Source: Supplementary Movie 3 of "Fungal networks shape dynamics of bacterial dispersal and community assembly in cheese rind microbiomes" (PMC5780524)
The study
The authors grow the bacterium Serratia proteamaculans (strain BW106) together with the filamentous fungus Mucor lanceolatus (strain SN1), both isolated from the same Saint-Nectaire cheese, and study how the bacteria behave in the presence of fungal hyphae, from single cells to whole communities.

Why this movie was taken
It is one of several replicate close-up recordings of contacts between the two microbes. Both were co-inoculated on a thin layer (about 0.7 mm) of 1.5% BHI agar and kept at 24 °C for at least 10 h before imaging. Phase contrast, inverted microscope, 40x objective (stated as 400X magnification); no fluorescent marker. Single panel with black side borders: a Mucor hypha enters from the lower left, with its tip at a Serratia colony; a second compact colony lies to the lower right. A red arrow added by the authors may appear as a pointer. No clock or scale bar is visible in the first and last frames; the frame interval is not stated.

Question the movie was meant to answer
What do individual Serratia cells do, if anything, where a colony and a Mucor hypha meet?

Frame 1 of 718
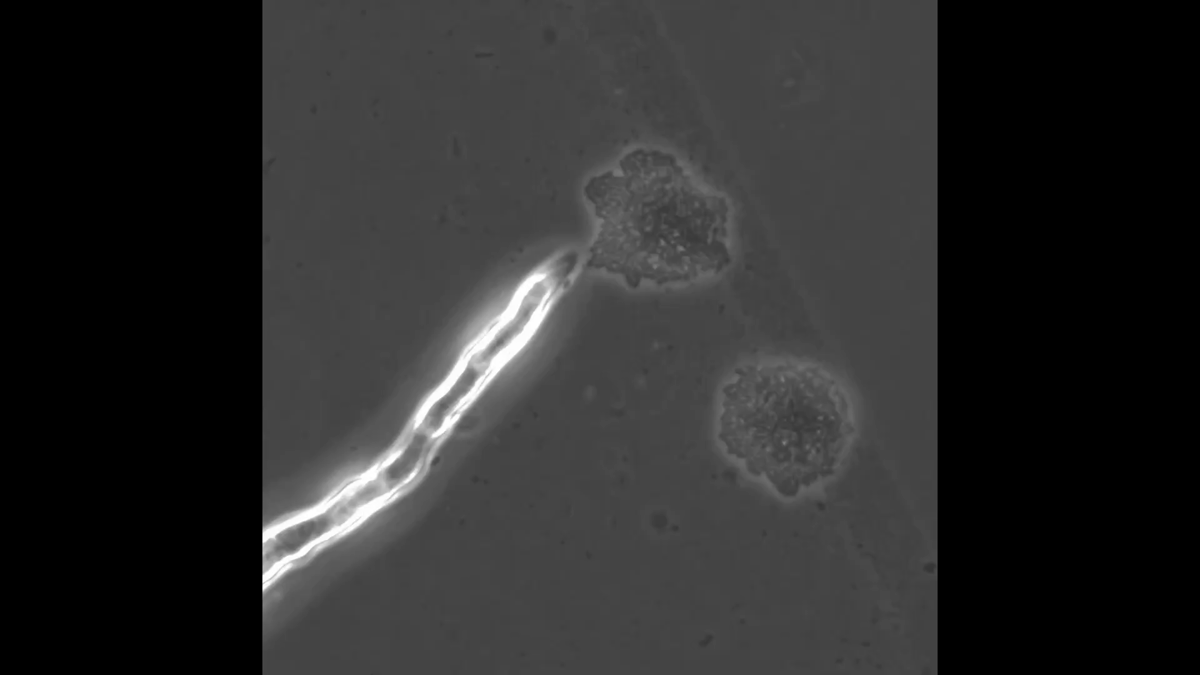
Two neighbours from the same cheese rind are about to share a surface. Serratia is a rod-shaped bacterium that can swim with flagella, but on agar it needs a continuous liquid film to do so. On a drier surface, dividing cells stay packed where they are born. Mucor grows as a wide, mostly undivided tube, extending at its tip under turgor as cytoplasm delivers wall material. In other fungus-bacterium pairs, water held along hyphae lets bacteria travel as if on a road, so the movie tests whether contact with the hypha frees individual Serratia cells to move.

At this moment the hyphal tip has just reached the first colony, or is about to. Both colonies are still compact, with densely packed cells and sharp edges, as expected from growth by division without dispersal. The second colony, rounder and away from the hypha, serves as a built-in comparison. The pale rim around the first colony merges with the one around the tip, which probably means their liquid menisci have joined, although phase halos could look similar. A small dark body or two beside the tip might be bacteria already in that film. The flank farther back carries no obvious crowd of cells, and one frame cannot show whether anything is swimming.

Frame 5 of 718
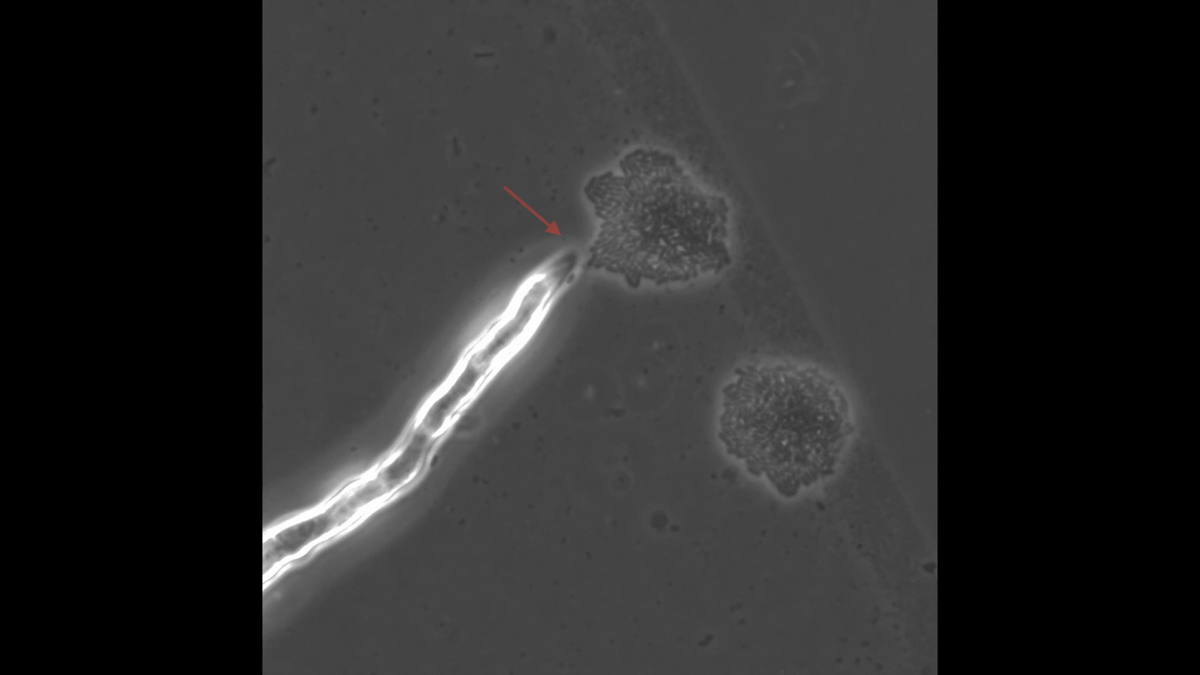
A bacterium-sized body is already moving in the film beside the Mucor tip. It starts two to three cell lengths behind the apex, on the flank facing the second colony, and slides forward by a little over half its own length. The hypha and both colonies hold still, so this is not stage drift. A single Serratia cell swimming in liquid held against the fungal wall would fit, but over so short a path a passive particle drawn toward the junction would look the same. The authors' arrow fades in over the tip, where a thin pale band still separates the fungal wall from the nearest packed bacteria.

The Serratia cells now show as short rods lying side by side in small aligned patches, though only because the video has sharpened, not because they rearranged. Such patches are what dividing rods make when they push against their neighbours in a confined layer. The darker middle of each colony is probably where cells have begun to pile up. No rod has left the colony edge.

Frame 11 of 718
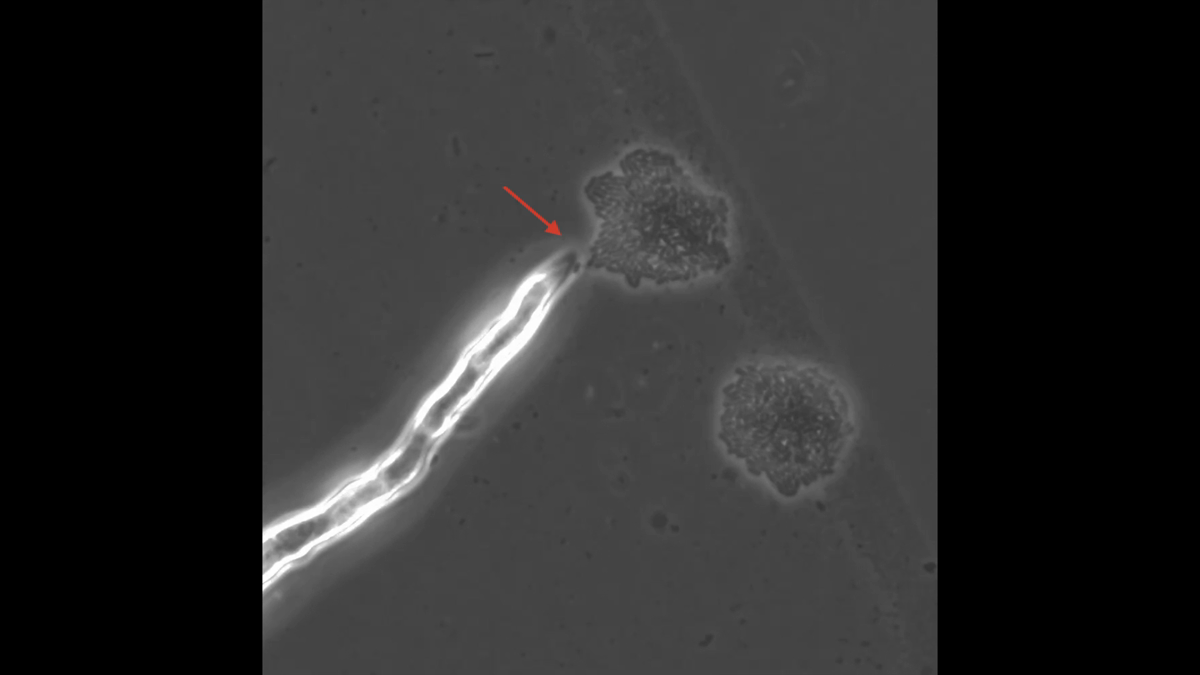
The bacterium-sized body beside the hyphal tip keeps moving toward the apex, so the film there is fluid enough to let it slide along the fungal wall. It covers about one more cell length at a fairly even pace, leaving it roughly one length behind the apex. The hypha and both colonies hold still, and a similar dark body farther back along the hypha does not move.

Stuck debris is therefore ruled out for the moving body. A single Serratia cell swimming through a thin film would fit, but liquid drawn toward the junction could carry a passive particle the same way, and without a known frame interval I can't judge its speed. The movement runs toward the colony, so it is not yet dispersal: no rod has visibly left the colony edge.

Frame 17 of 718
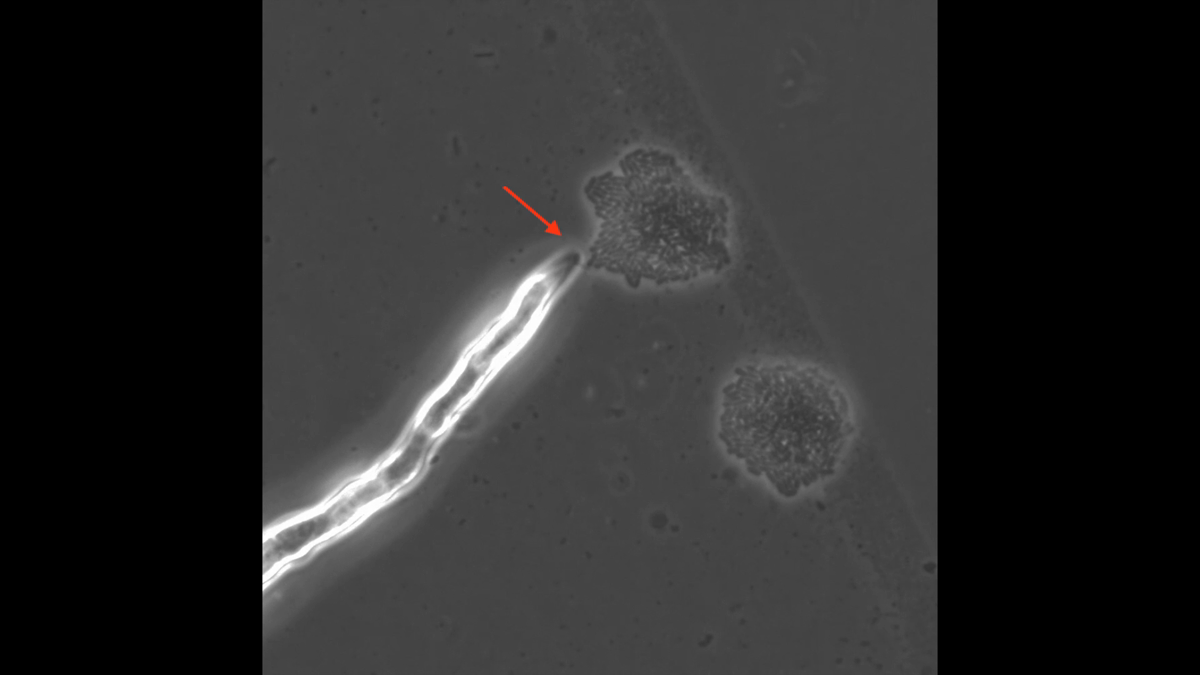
The small body in the hyphal film reaches the Mucor apex and does not cross to the colony. It slides from the flank onto the end of the fungus, slows, and comes almost to rest there as an extra dark patch, partly masked by the dark fungal tip.

Hugging the curved wall is what a Serratia cell would do if it were swimming in a film that clings to the fungus, and a simple pull of liquid into the colony junction now explains the path less well. Flow around the apex could still carry a passive particle, and no flagellar activity can be seen directly. The hypha has not measurably lengthened, and the rods at the colony edge keep their places, so contact has not yet visibly released any of them. The separate colony is unchanged too.

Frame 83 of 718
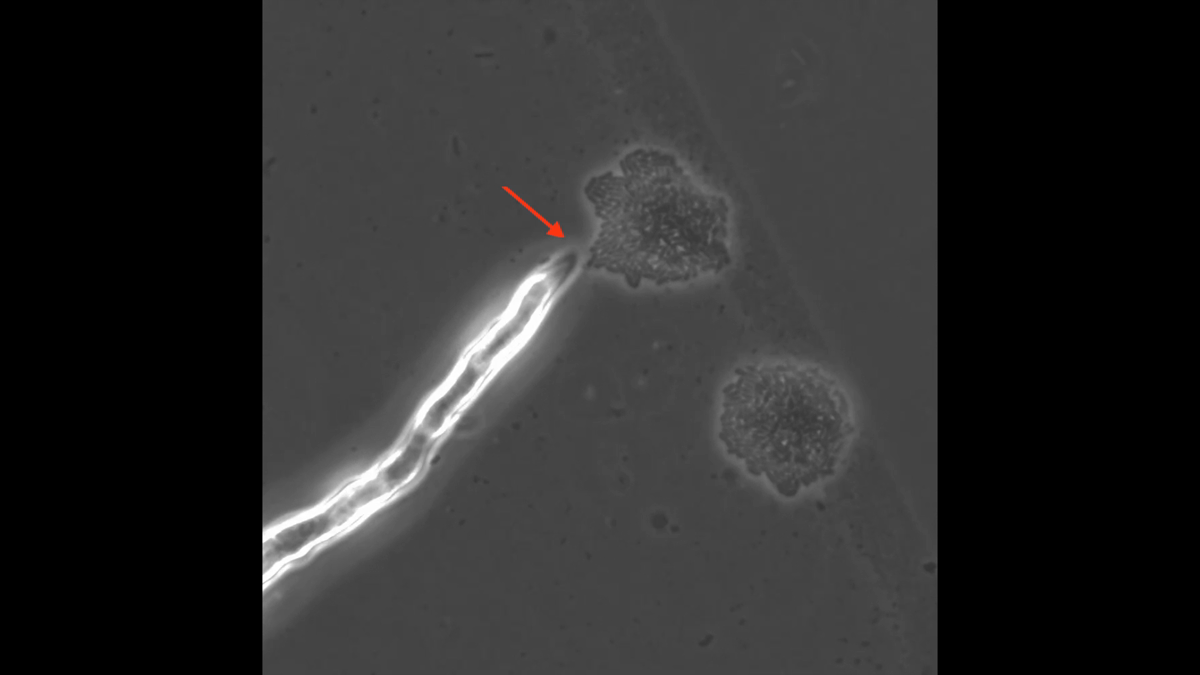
A single rod is shuttling around the hyphal apex inside the film, which fits a Serratia cell swimming while confined to the fungal surface. It rests at the apex, backs about one cell length down the flank it came from, turns across the wall there, and returns. It then works round to the other side of the apex, lingers, and sets off along the opposite flank. By the end it lies about two cell lengths back on that flank, away from the colony. It can be followed throughout, partly masked by the dark tip, so this is one cell and not several taking turns.

Travel toward the colony and then away from it is hard to explain by a steady pull of liquid into the junction. Self-propulsion is now the better reading, with surface tension probably keeping the cell against the wall. A swirling or pulsing flow isn't excluded.

The hypha has not measurably lengthened, both colonies keep their outlines, and no rod has visibly left the contacted edge. So the film carries one visible cell, whose origin these frames don't show.

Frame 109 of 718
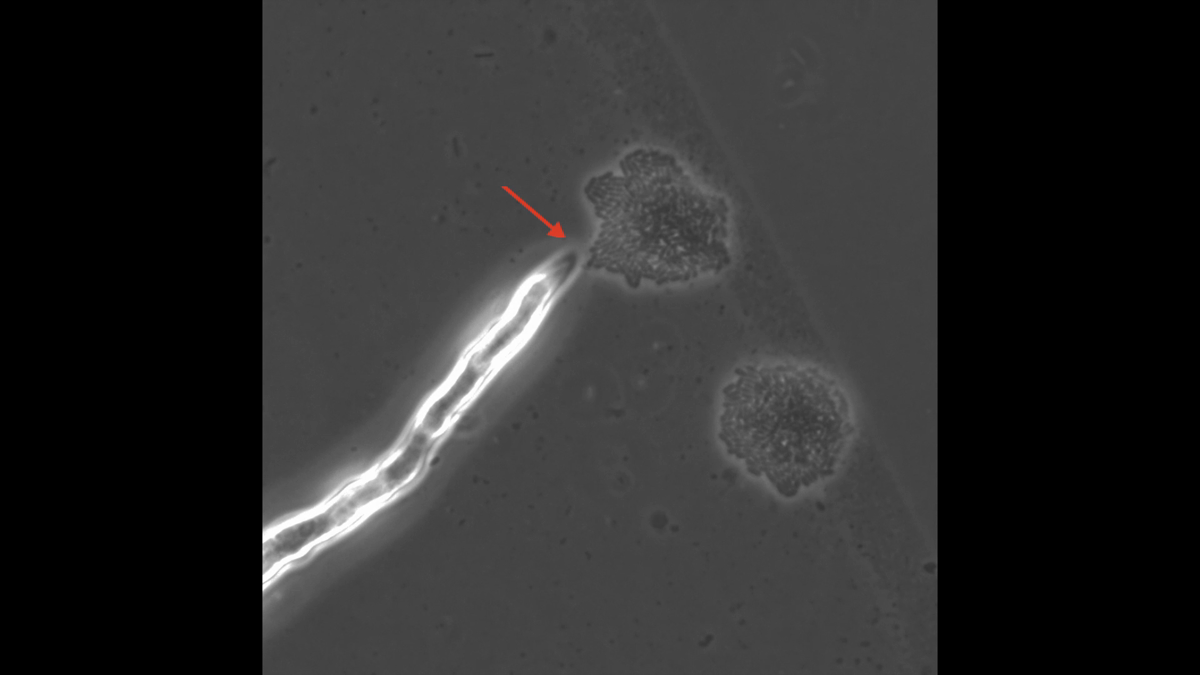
The Serratia-sized rod is leaving the Mucor tip along the fungal wall, away from the colony. It slides back on the flank facing away from the second colony, from about two cell lengths behind the apex to about eight. As it enters the bright phase halo it no longer looks like a dark rod and shows only as a small moving dent in the light at the hyphal edge. Its pace is steady, roughly one cell length every four or five frames, so it neither paused nor attached.

This is movement away from the colony along the hypha, so the liquid film there is long enough to serve as a track, not just a puddle at the tip. Small specks on the agar just outside the wall hold their positions throughout. Mobility seems restricted to the fungal surface, although some of those specks may be inert debris rather than stranded bacteria.

The Serratia rods facing the tip keep their arrangement, the separate colony is unchanged, and the hypha has not measurably lengthened. No further cell is visibly released from the colony.

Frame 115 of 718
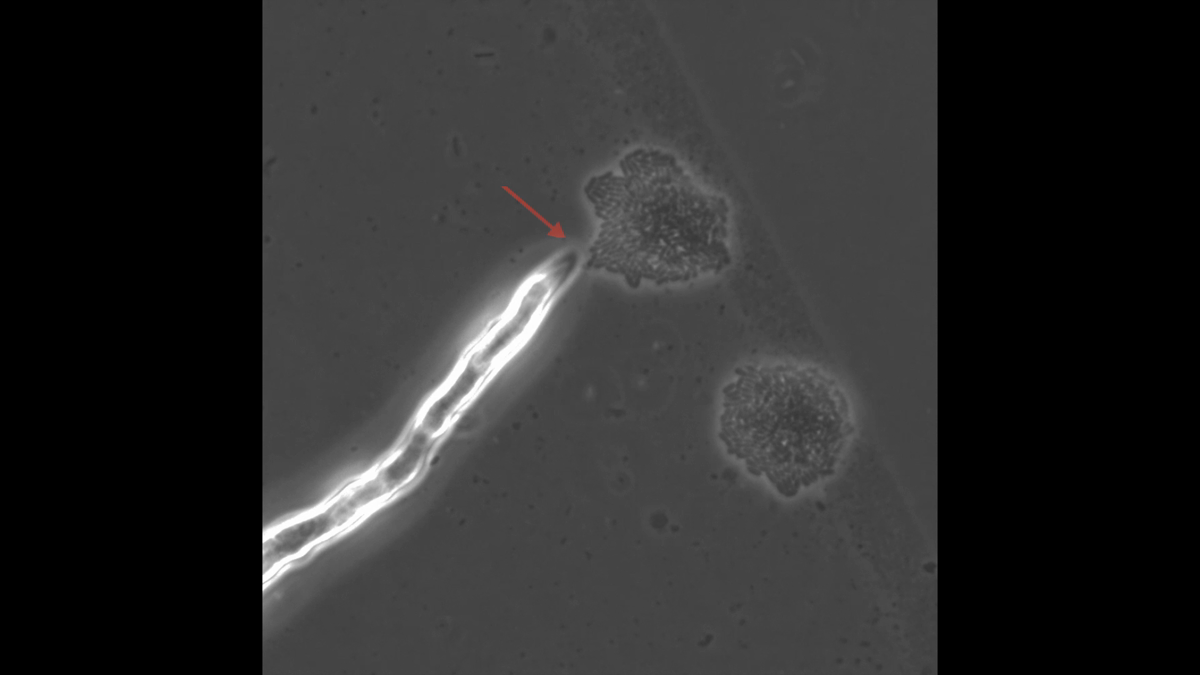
The travelling cell continues back along the Mucor wall, still away from the colony. It covers a little over one more cell length in these few frames, to between nine and ten lengths behind the apex, at the same even pace. In the bright halo it shows only as a faint moving dent in the wall's outline, easy to miss.

Steady progress along one wall fits a Serratia cell swimming within the hyphal film, although a drift of liquid away from the tip would look similar over so short a stretch. Traffic is a single cell rather than a stream fed by the colony: the rods facing the tip keep their places, and the second colony is the same. The tightly packed edge suggests that being close to a wet hypha is not enough to free the rods at once. They may be held by neighbours, by matrix, or by too thin a liquid layer at the junction, and these frames can't separate those possibilities.

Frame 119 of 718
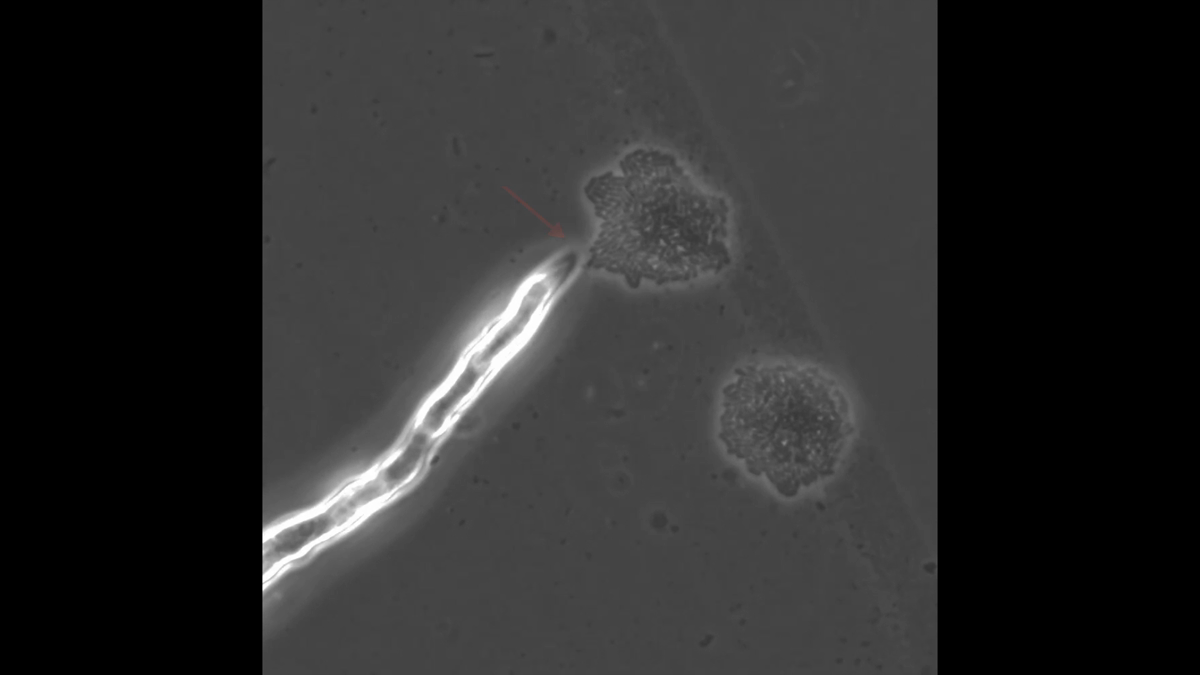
The travelling cell moves less than one more cell length back along the same Mucor wall, to about ten lengths behind the apex, still hidden in the bright halo except as a small moving dent. The Serratia rods facing the tip keep their places, and the second colony is the same. The two dark specks just outside the wall also stay where they were, so they are either stuck or beyond the mobile part of the film.

The Mucor tip still hasn't measurably lengthened since the movie began. Fast-growing hyphae advance by about a micrometre per minute in other fungi (Aspergillus nidulans, PMC5880334). Either the recording has so far covered little real time, or this tip has slowed or stalled, perhaps on meeting the colony. A cell crossing ten of its own lengths in a few dozen frames favours little time, because a swimmer covers that distance in seconds. If so, the absence of further released cells says little about what contact will eventually do.

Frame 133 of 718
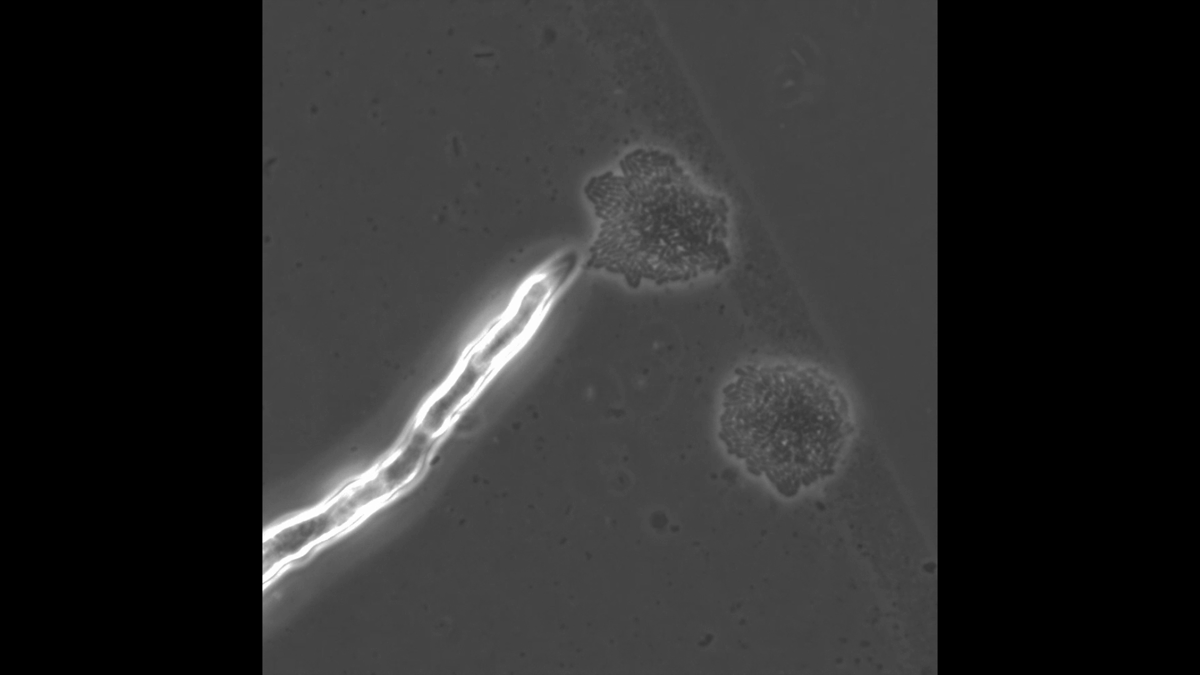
The single Serratia-sized cell keeps travelling away from the colony along the Mucor wall. It covers about three more cell lengths in this interval, to roughly thirteen behind the apex, so the liquid track reaches well beyond the tip. It still lies in the bright halo and shows as a brief, moving distortion of the fungal edge. Its pace has hardly changed since it left the apex.

With the authors' arrow gone, the film at the junction is in clear view and no bacterium is seen crossing it. The rods along the colony edge stay packed side by side, and the nearest ones, at the corner, lie about one cell length from the fungal apex. The film around the tip is empty because its one traveller has gone down the hypha, and no replacement follows. The rods probably remain held by packing or by too little liquid between them, but their stillness can't show whether they have working flagella.

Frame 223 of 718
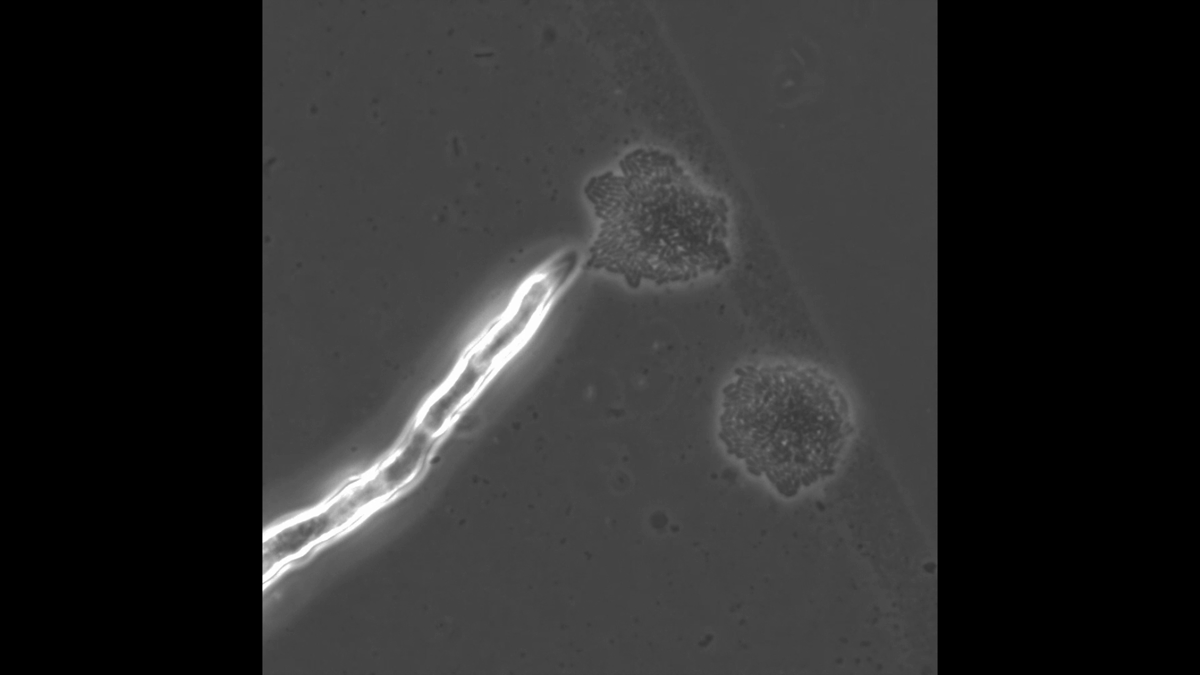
The Serratia-sized cell travels the length of the Mucor hypha in view, past the bend, showing that the wet wall carries a bacterium far from the colony. It can be traced along the same flank throughout. At the bend it leaves the bright halo for a while and is plain again as a dark rod, then runs on. By the end it has stopped about 29 cell lengths behind the apex, the farthest it has been.

Its speed is nearly constant, a cell length every five frames or so, as expected of a swimmer in a continuous film. In Bacillus on Aspergillus hyphae, such travel depends on flagella, and a mutant without them moved at about 0.05% of the normal rate (PMC7574024). Here the mechanism is inferred, and flow away from the tip could still mimic it.

A similar dark body on the opposite flank at the bend never moves. It is either a bacterium that has stuck or debris. At the tip, the rods at the colony corner keep their places and none is seen crossing. The separate colony is unchanged, and the tip has not measurably lengthened.

